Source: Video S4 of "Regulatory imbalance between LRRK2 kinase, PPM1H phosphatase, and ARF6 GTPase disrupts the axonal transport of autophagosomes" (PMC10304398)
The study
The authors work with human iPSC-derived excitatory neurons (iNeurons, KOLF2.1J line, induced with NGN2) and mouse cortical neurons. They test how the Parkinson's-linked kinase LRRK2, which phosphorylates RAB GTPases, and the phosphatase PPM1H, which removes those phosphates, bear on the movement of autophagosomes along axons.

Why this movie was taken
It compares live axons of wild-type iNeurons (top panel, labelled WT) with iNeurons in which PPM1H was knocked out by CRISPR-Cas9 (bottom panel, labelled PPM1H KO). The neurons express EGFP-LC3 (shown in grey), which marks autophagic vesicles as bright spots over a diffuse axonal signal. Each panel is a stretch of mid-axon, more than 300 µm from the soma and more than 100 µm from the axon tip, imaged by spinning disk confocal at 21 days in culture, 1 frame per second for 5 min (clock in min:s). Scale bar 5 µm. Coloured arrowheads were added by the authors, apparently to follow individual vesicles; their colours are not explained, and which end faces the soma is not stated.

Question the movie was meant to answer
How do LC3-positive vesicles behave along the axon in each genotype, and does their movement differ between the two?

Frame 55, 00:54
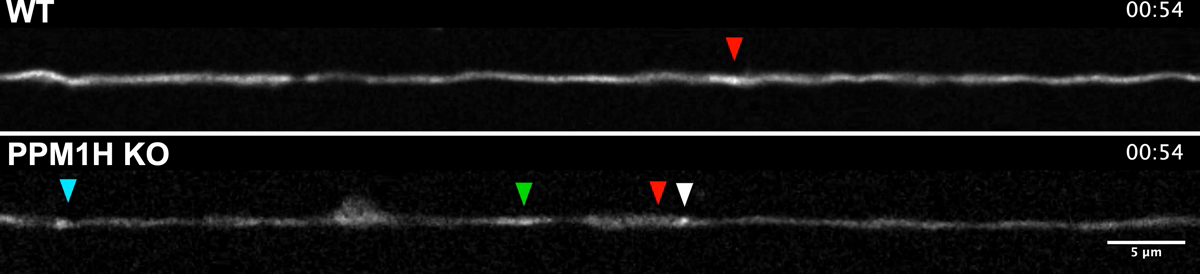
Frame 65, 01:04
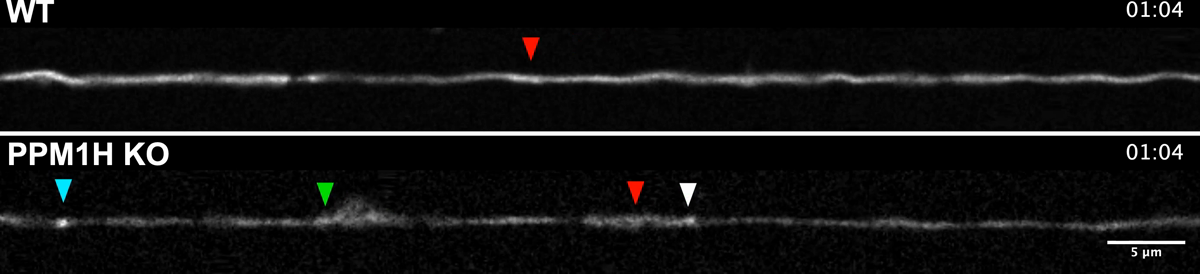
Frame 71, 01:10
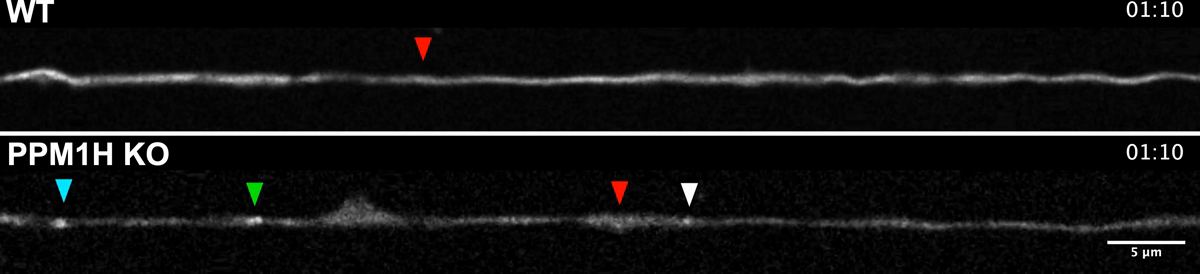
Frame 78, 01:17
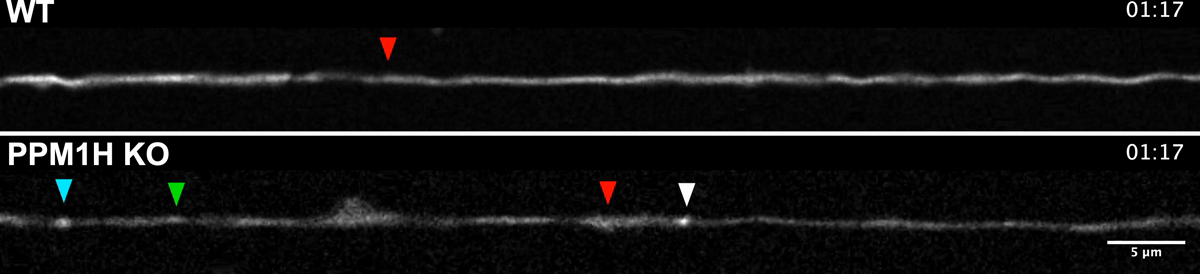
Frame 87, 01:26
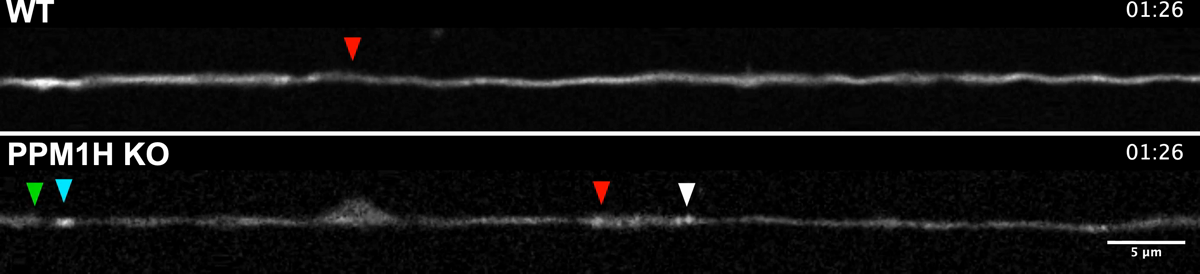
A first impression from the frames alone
Both minutes-long stalls occur at sites with a resident LC3 structure that stays when the vesicle leaves. Seen: the earliest runner parks at about 00:54 where an LC3 spot already sat, and a dim spot remains when it leaves at about 04:55. At the central site a fixed LC3 spot is likewise exposed each time the stalled vesicle backs away. Inference: stalling in the knockout may involve capture at, or docking to, stationary organelles rather than motor opposition alone. A resident lysosome or amphisome carrying phospho-RABs and adaptors could act as a docking partner. The notes described the first site; the parallel between the two is new.

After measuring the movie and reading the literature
Stalled autophagosomes and pre-existing dim axon spots
In one axon lacking PPM1H, one autophagosome parked for four minutes exactly where a dim fluorescent spot already sat and remained afterwards, but the second claimed case is only near such a spot, and 13 of 17 long stalls measured across four movies do not begin on a distinct one.

What cannot be tested comes first: this movie has no lysosomal, synaptic or RAB label, no long WT stall, and I found no second knockout movie. Why vesicles stop is therefore inference. What can be tested is whether they stop on something already there.

At the first site the answer is yes, once. A dim spot lies at x=62 from the first frame, 0.75-0.81 µm wide. The cyan-marked vesicle lands on it at about 54 s, stays to about 294 s and leaves; a slightly brighter spot remains in the last frames. Only 1-4% of axon positions have so distinct a bump. The spot is no brighter than ordinary diffuse stretches of axon and lies between dark gaps, so a small varicosity fits as well as an organelle.

At the central site the answer is only partly. The fixed maximum at x=678 is real but is the rim of a broad swelling. The vesicle starts 1.1 µm away, sits 0.3-0.5 µm away for two minutes, then jitters out to 2.4 µm; 34% of its frames are within 0.5 µm. A red-marked vesicle also began there.

With vesicle-free reference windows, 4 of 17 stalls of 25 s or more fall in the top 10% of local bumps, against 1.7 expected (p=0.08): 2 of 7 here, 2 of 10 in three other movies, the latter both by one vesicle. A weak preference is not excluded, and an earlier, contaminated version looked stronger. In this axon, travelling vesicles crossed 17 spots and stalled at three; the green one crossed nine without parking, though it slowed at both claimed sites. Red's three other listed stalls and yellow's one were on no spot.

The best-supported account is ordinary: opposing motors make vesicles stall, as the authors propose and MLi-2 rescue supports, sometimes at local axon features. Boutons, where LC3 amphisomes are known to stop (PMC6884526), or crowding (PMC6823667), could set the place. Docking to a phospho-RAB-bearing organelle remains possible but unsupported.

The paper's Figs 3, 6 and S4 and the passages read do not treat pause location. Its Fig 3A kymograph seems to start about 70 s into this recording, omitting the arrival (my estimate). What is new is one unreported event in one axon. A fair test needs many axons with LAMP1 and synaptic labels and randomised positions, in WT, knockout and knockout with MLi-2.

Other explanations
(1) Docking to a stationary LC3 organelle (reader's idea). For: site 1; Mock x=463 (rank 0.06). Against: site 2 offset and wandering, 13 of 17 unmatched, 0 of 9 for green, no label. ~10%.
(2) Presynaptic bouton stopover: LC3 amphisomes preferentially stop at active boutons (PMC6884526); a bouton could look like a bump of diffuse EGFP-LC3. No synaptic marker here. ~13%.
(3) Steric slowing at stationary organelles, actin-rich or crowded regions, known for other cargos (PMC6823667). For: stall at the distal rim of a swelling; green slows across it. ~10%.
(4) Chance alone: 23-29% of random positions lie within 0.5 µm of a weak maximum. Fits site 2 but poorly fits site 1 (1-4%). ~7%.
(5) Remnant left by the vesicle at site 1: the spot was there before arrival, so it cannot explain it all; the small excess rests on four frames.

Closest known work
Nearest: PMC6884526 (opened by keyword): LC3/SIPA1L2 amphisomes preferentially stop at presynaptic boutons, dwell regulated by PKA. Same: place-dependent stops of LC3 vesicles. Different: labelled boutons, no LRRK2/PPM1H.
PMC6823667 (opened by keyword): review; stationary cargo and actin-rich regions stall moving cargo, citing Che 2016 and Sood 2018 (not opened). Not PPM1H-KO autophagosomes.
PMC12312394 (opened by keyword): LRRK2 axonal transport review; about half of axonal lysosomes are stationary, AVs fuse with lysosomes on the way; no docking cause of stalls in the passages read.
PMC10304398 (source, opened): stalls measured, sites not.
PMC11455771, PMC9768381: search abstracts only.
Left as new: one unreported event in a PPM1H-KO axon of arrival at, and departure from, a persistent dim spot.

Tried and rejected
- Peak-distance test: weak maxima too common to be telling; site 1 stands out only at higher prominence.
- First 30-stall ranking (9 of 30 below 0.1, KS p=0.01) replaced: reference windows for white contained white itself, ARF6QL x=511 is a crossing neurite, short stalls included. It pointed towards the reader's claim; the cleaned set gives p=0.08.
- Best-bump-within-0.5-µm version: nominally 4 of 17 (p=0.08), but the white A entry is contaminated by the late vesicle position; without it 3 of 16.
- WT crossing spots listed but no WT stall was scored, so no genotype comparison.
- Integrated-intensity additivity at site 1 abandoned: flanks change as the runner approaches.
- S5 mitochondria and S2 opened but not analysed.
- Stalls were hand-picked from kymographs, and one vesicle may contribute several.

